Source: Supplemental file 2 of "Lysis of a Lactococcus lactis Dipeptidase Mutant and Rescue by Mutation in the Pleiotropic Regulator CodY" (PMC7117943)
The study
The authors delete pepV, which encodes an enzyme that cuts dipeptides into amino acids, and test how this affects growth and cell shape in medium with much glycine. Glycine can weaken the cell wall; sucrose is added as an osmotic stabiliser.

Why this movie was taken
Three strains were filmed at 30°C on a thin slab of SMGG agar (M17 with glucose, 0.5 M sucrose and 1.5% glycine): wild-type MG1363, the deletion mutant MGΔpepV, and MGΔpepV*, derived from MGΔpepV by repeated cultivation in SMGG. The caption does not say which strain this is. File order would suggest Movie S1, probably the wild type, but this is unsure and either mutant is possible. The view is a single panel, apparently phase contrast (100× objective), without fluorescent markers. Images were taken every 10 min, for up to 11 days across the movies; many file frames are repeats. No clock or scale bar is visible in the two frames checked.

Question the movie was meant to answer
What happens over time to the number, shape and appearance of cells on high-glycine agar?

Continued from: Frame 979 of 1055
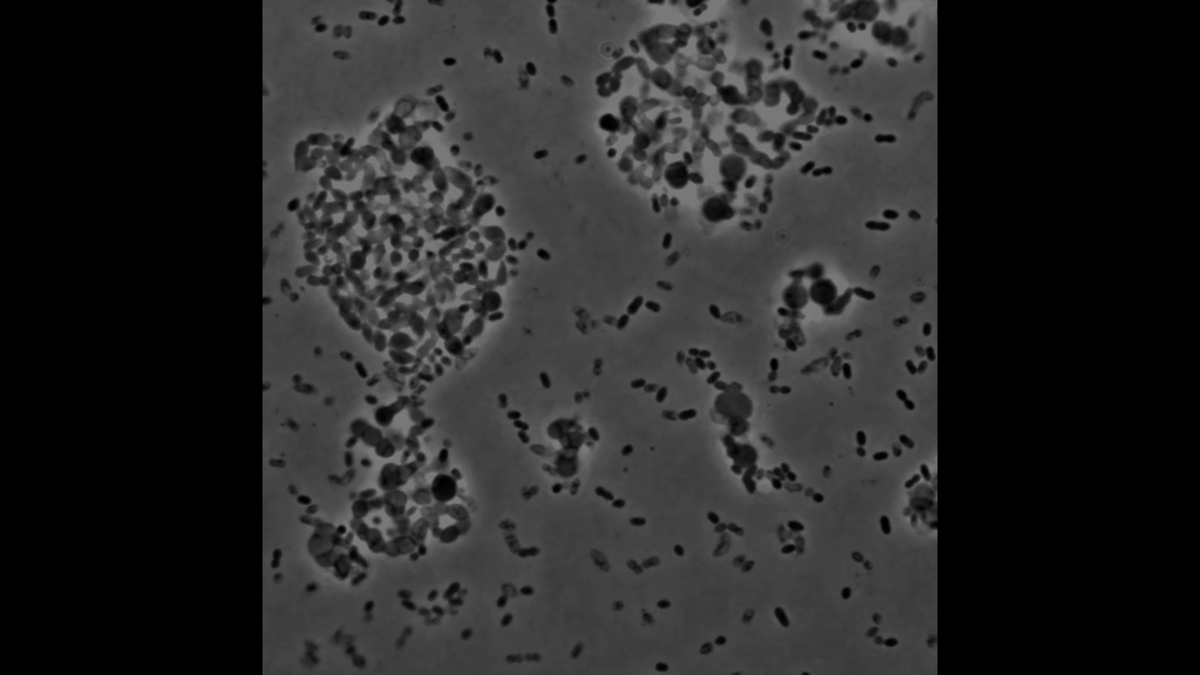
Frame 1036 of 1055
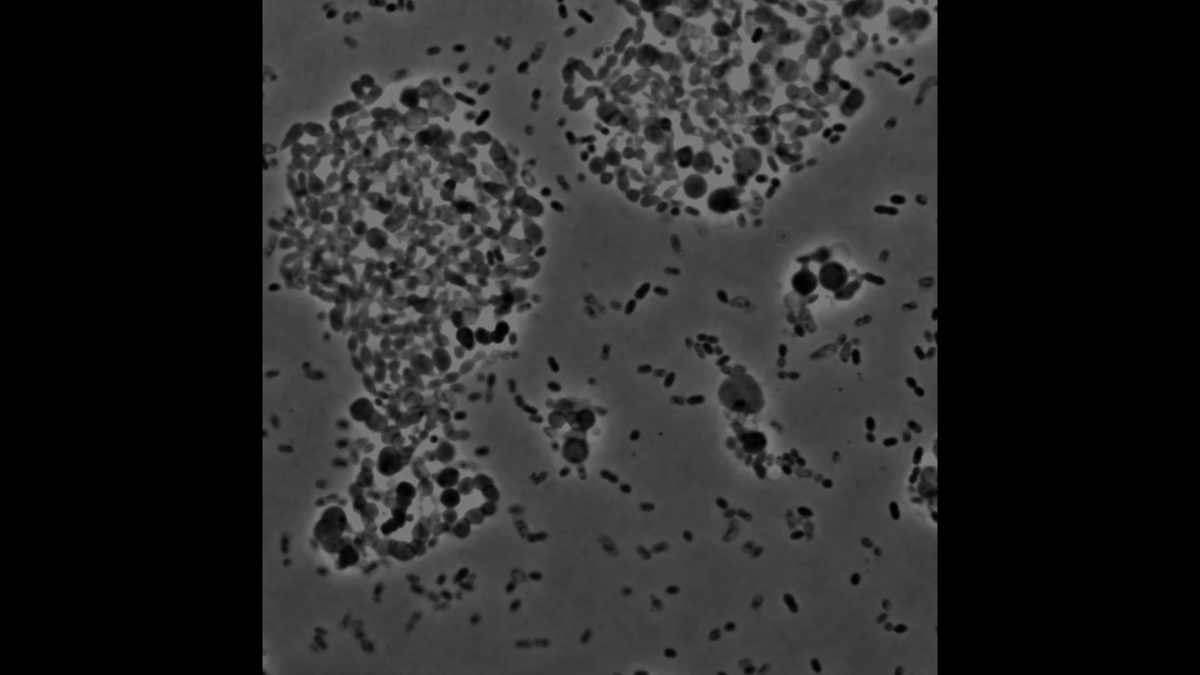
The growing lineages keep multiplying until neighbouring colonies merge. The large left colony adds many short lemon-shaped cells and joins the lower-left group by a broad bridge, while the upper central colony fills in and meets the group at its upper right. Their edges push isolated compact cells aside, and these still do not divide.

Some swollen cells lose volume to a new neighbour. In the upper central colony, a dark sphere shrinks within one step as a grey sphere of similar size appears beside it. In the lower-left group, another dark sphere shrinks while a small dark body touching it swells to match. Jumps this fast are unlikely to be septation; cytoplasm pressed through a gap in the wall would explain them. In other Gram-positive bacteria under osmotic protection, turgor extrudes wall-deficient cells through wall lesions in this way (PMC9981463).

Other cells abruptly condense: grey lobed bodies at the left colony's right edge and in the lower-left group turn very dark in one step and stay so. A grey sphere in the right-hand group later shrinks as it darkens, while a pale bleb appears at its foot. Sudden water loss into the sucrose medium, perhaps after membrane damage, could explain this, so darkness alone does not show health. The large grey sphere below the middle keeps swelling. The strain remains unidentified.

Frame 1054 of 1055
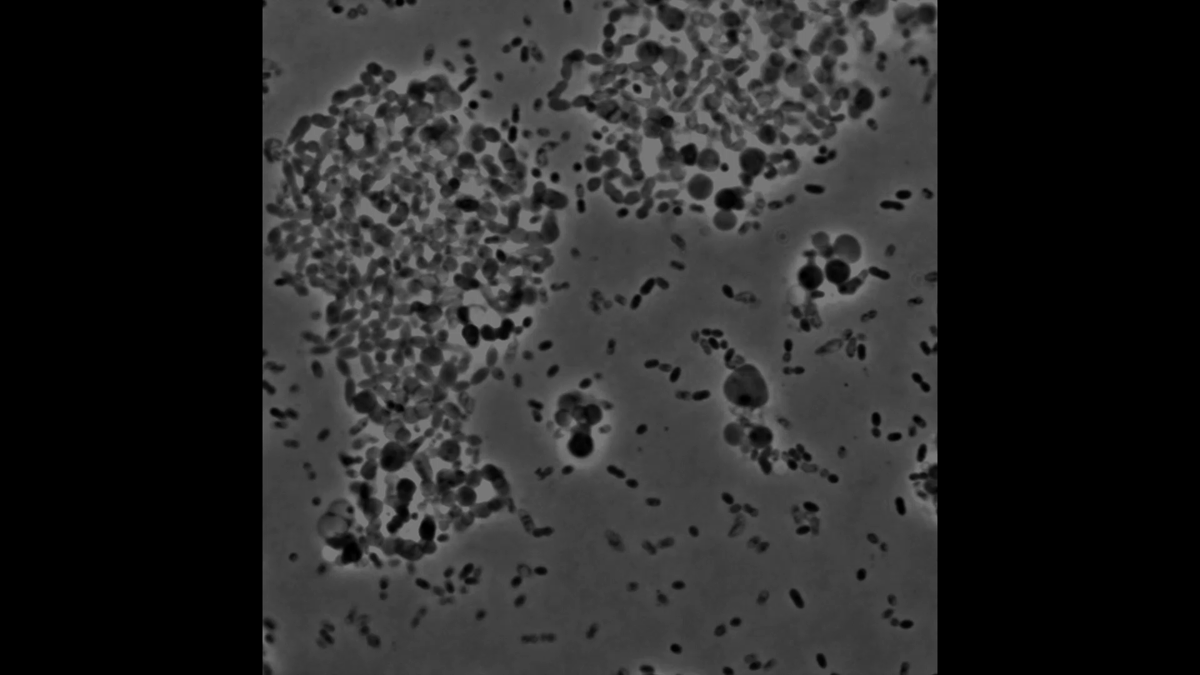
The growing lineages keep multiplying while their swollen cells go on failing. Short lemon-shaped cells push the large left colony's right edge outward, displacing compact cells that still do not divide.

New grey spheres appear beside dark bodies: one below the upper central colony, pale at first and then denser, two in the right-hand group and, late, one in the chain below the middle. Cytoplasm bulging through gaps in a weak wall, kept from bursting by sucrose, could produce them, though neighbouring cells may simply be rounding up.

In the small central group, a mottled sphere first pales and then turns very dark within a few frames, another probable condensation, while the lobed body at the lower left fades to a pale remnant. The black bodies at the left colony's edge keep their form as neighbours proliferate, supporting collapse rather than health.

Overall, a few lineages form misshapen colonies after long delay and scattered lysis, while most isolated cells stay arrested. This fits growth barely possible on this much glycine. A wild type slowed by glycine could look like this as well as a mutant, so the strain is not shown.

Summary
*Lactococcus lactis* stays ovoid by confining peptidoglycan synthesis to midcell, where it elongates the cell and builds the septum; the two can be uncoupled, giving filaments (PMC5965867). Glycine can replace alanine in wall precursors and weaken cross-linking, while sucrose lowers the osmotic load. Here these processes came apart. The file repeats images in a fixed pattern of about 2.5 frames each, so at 10 minutes per image the movie spans about 70 hours, or three days.

Cells began dark and ovoid (frame 1). By frame 58 (about 4 h) they had not generally doubled, and scattered cells had lost contents. From frames 193 to 652 (about 13 to 43 h) a minority elongated into spindles, clubs and loops, so wall growth outran septation. Long bodies gradually came apart into spindles by frame 697. Between frames 745 and 877 (about 50 to 58 h) a few lineages began sustained multiplication, forming chains of misshapen segments; the large left colony then doubled its area in roughly 8 h. By frame 1054 colonies had merged into large masses of short lemon-shaped cells with spheres and lysed remnants. Most isolated compact cells never visibly divided.

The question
The movie answers partly. Cell number barely rises for about two days, then increases strongly in a few lineages (frames 745, 877, 1054). Shape goes from uniform ovoids (frame 1) to enlarged, bent bodies (frames 307, 652), then to shorter but irregular cells and spheres (frames 931 to 1054). Appearance changes through scattered fading from frame 58 onward, and sudden condensation of some swollen cells to very dark bodies (frames 931, 1036). Long delay, poor septation and lysis fit glycine stress.

The two companion movies show the other extremes. In one, most cells become ghosts early, a few balloon and no colony forms; in the other, nearly all cells multiply at once, in near-normal shape, into a confluent layer. If file order follows wild type, MGΔpepV, MGΔpepV*, all three fit: this movie would be a wild type slowed by glycine, and the lysing one the unadapted mutant. That is the likeliest reading, but without labels or a glycine-free control neither the strain nor PepV's role is proven.

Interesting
1. Growth arises mostly where cells began in groups, though one pair and a lone rod also grew, while isolated compact cells stay arrested: none of 22 checked divided between frames 305 and 745. Amino acids from lysed neighbours could help, or groups may simply offer more chances for a rare survivor or mutant. The cause is a guess. Vary seeding density, add alanine, and replate and sequence late colonies.

2. One member of a pair fades while its sister stays dark, often for long periods. Completed septa probably contain each failure. I am confident of the pattern, less so that dark sisters are alive. Propidium iodide, membrane dye and transfer to glycine-free medium would test this.

3. Dark swollen bodies repeatedly shrink in a single step while a new sphere appears against them (frames 875 to 877, 973 to 975, 1005 to 1007), and one such sphere later collapsed together with its partner (frames 909 to 911). Cytoplasm extruded through a wall gap explains this better than division, as in the L-form escape of other Gram-positive bacteria (PMC9981463). The timing is clear; the mechanism, and whether the spheres live, are guesses. Fluorescent D-amino acids, DNA and membrane dyes, and sucrose shifts would test them.

